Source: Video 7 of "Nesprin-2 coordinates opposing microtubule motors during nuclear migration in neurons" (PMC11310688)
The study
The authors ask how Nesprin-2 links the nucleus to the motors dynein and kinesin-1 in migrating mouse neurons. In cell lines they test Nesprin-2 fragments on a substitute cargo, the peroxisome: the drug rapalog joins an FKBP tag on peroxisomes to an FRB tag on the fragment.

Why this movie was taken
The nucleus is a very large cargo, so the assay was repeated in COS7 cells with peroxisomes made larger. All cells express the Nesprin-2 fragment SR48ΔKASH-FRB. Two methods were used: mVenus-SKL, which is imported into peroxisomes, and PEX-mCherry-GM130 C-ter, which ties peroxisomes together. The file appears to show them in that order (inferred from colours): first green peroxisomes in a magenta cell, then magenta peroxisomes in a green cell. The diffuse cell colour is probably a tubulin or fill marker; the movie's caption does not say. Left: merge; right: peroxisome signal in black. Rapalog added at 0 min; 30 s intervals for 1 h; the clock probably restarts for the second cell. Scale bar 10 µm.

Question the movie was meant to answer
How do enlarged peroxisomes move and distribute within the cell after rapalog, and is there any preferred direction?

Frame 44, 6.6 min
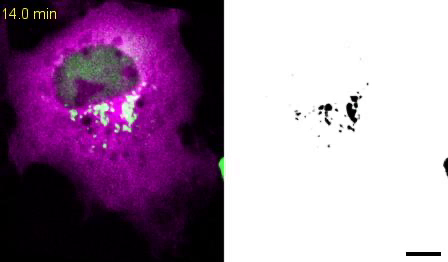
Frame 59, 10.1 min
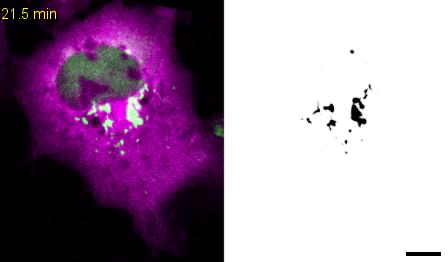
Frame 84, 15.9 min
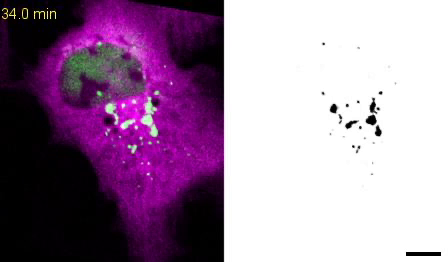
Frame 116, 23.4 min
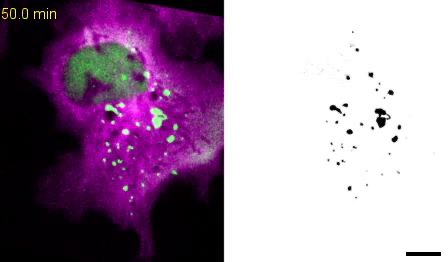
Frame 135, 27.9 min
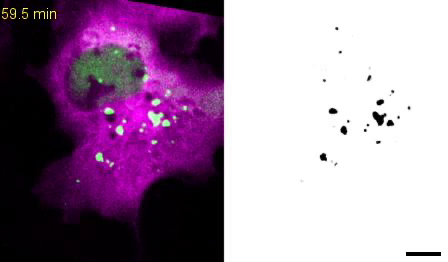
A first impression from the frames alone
Both cells pack their bulky peroxisomes first and move them outward late. Seen: in the first cell the bulky column packs by about 14-21.5 min, loosens from 23.5 min, and some bodies move out by 39.5-50 min. In the second cell the largest mass compacts by 11 min, turns jagged and sheds a lobe by 21 min, and starts its long run only after about 46 min. Established: SR48 can engage both dynein and kinesin-1, and opposing motors can alternate. Inference: the cargo may pass from an inward or balanced phase to a kinesin-1-dominated one, perhaps as fragment density on the membrane rises or a tether gives way. The same order with two different enlargement methods makes this more than one cell's accident, but n is two and the timings differ.

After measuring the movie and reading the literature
Peroxisomes spread mostly late, without packing inward first
In 2 of 2 filmed cells the enlarged peroxisomes did most of their outward spreading after about 35 minutes, but in 0 of 2 did they first gather inward as a group, and the motor switch proposed to explain it was not tested by any movie.

The test that the proposed motor switch most needs, motor or fragment level on the peroxisomes over time, cannot be run: these are not imaged, the pixels are saturated, and there is no no-rapalog or dynein-inhibited movie. The cause is therefore untested.

Nesprin-2's SR48 fragment can hold both dynein and kinesin-1. The first reader proposed that bulky peroxisomes carrying it pack first and are driven out later, in both cells.

Late spread is seen in 2 of 2 cells. Half of the net rise in spread is reached at about 37 min (SKL) and 40 min (GM130), at three thresholds. Only the GM130 cell truly waits, flat until about 24 min; the SKL cell already spreads in its first 8 min, pauses, then spreads again. The largest GM130 body makes a long final run, 18 µm in ten minutes relative to the nucleoli, but partly along the nuclear edge, while the cell reshapes.

Packing as a shared first phase fails: 0 of 2 cells gather inward as a group. A local column forms in 1 of 2, at 14-23 min, but its share of peroxisome area (56%) barely exceeds the start (51%), and it is longer, not more solid. In the GM130 cell two touching lobes join and the object count falls slightly, with falling total area. The same measure finds strong packing in the BicD2 cell.

Other movies, one cell each: ordinary-size SR48 reaches half-spread at 32-33 min and 5A-AAVV at 44.5-46 min (two of three thresholds), against 11 min for active Kif5B; LEAA spreads only modestly. So enlargement is not required.

What went against my first reading: the paper counts active SR48 peroxisomes from the first five minutes (Fig. 4C) and about 40% plus-end runs in another cell line imaged within 30 min (Fig. 5G). That disfavours a late switch to kinesin-1, but also slow kinesin-1 engagement. And 5A-AAVV keeps minus-end runs and binds kinesin-1 less, so it does not exclude dynein. My best inference, about 50%, is ordinary two-way movement spreading gradually from a central start, with cell reshaping contributing.

The paper already shows these cells at 0, 30 and 60 min (Fig. S4C) and plots late spread in Figs 4B and S3F. PMC6533058 already describes the perinuclear start and size-dependent resistance. What is left is per-cell timing, one cell each. Interest is low.

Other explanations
A. Inward/balanced phase, then kinesin-1 takeover (first reader): about 10%. For: local column in 1 of 2 cells; a slight fall in object count in cell 2; minus-end runs outnumber plus-end runs for SR48 in Fig. 5G. Against: group packing 0 of 2 here and 0 of 2 elsewhere; plus-end runs already present within 30 min. A balanced (non-inward) early state is not excluded.

B. Cell-shape change, drift and focus as main cause: about 20%. For: cell 2 nucleus moves about 65 px in file coordinates, the cell reshapes, new spots appear and bodies ahead of the largest also move the same way. Against: the largest body moves 18 µm relative to nucleoli in the last 10 min and gains on its neighbours. Cytoplasmic flow was not measured.

C. For the packing part only: chance joining of touching saturated blobs, about 75%. For: share of area fluctuates frame to frame, solidity unchanged. Against: cell 1's column lasts about 9 min at three thresholds.

D. Slow kinesin-1 engagement after coupling: about 20%. For: Kif5B half-time 11 min against 32-46 min in four SR48-type cells; LEAA spreads little. Against: early active and plus-end movement.

E. Crosslink or tether giving way: about 5%. GM130 linkage cannot act in V4 SR48 or SKL.

B and D may both contribute; C explains only the packing.

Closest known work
Nearest: PMC11310688 (source, opened). Same cells and constructs; late outward distributions plotted; no size effect on direction. Left as new: only per-cell timing (half-spread 32-46 min in four SR48-type cells against 11 min for Kif5B), one cell each.

PMC6533058 (opened; Budaitis 2019): in COS7, peroxisomes are loosely clustered near the nucleus and largely immotile before motor recruitment; citing Efremov 2014, 2-15 pN depending on size is needed to move one away. Same: start position, size-dependent load, kinesin-1 dispersal. Differs: recruited active kinesin, 30-min endpoint, no bidirectional adaptor.

PMC5581344 (opened): time-resolved peroxisome spread after recruiting kinesin, then myosin-V, with clustering in axons. Differs: myosin-V, not dynein.

Not opened, abstracts only: PMC9365671 (adaptor-activated kinesin-1 still lands slowly), PMC10662051 and PMC5954897 (reversals without regulators; stochastic motor activity).

No retrieved paper reports pack-then-disperse for SR48; the search covered titles and abstracts only.

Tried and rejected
- First Rg pass in cell 1 included bright edge debris; redone with it masked.
- Brightness as fragment density: rejected, saturated and rescaled.
- Linking all late bodies in cell 2 lost several tracks; only object lists used.
- Nucleolar patch as nuclear centre: off-centre, so radial distance is weak.
- My first-draft statement that LEAA never spreads was too strong: corrected crop and labels give a modest rise at three thresholds (against).
- My first-draft statement that both cells wait was too strong: cell 1 reaches 20% of its spread by 8 min.
- Absolute Rg for 5A-AAVV differs between two crops (about 11.5 and 18-23 µm at start); probably stray edge pixels in the second. Only its timing is used. Scale bars for Kif5B and BicD2 corrected to 31 px; LEAA still nominal.
- 5A-AAVV as proof that no dynein phase is needed: withdrawn, residual minus-end runs and weaker kinesin binding.

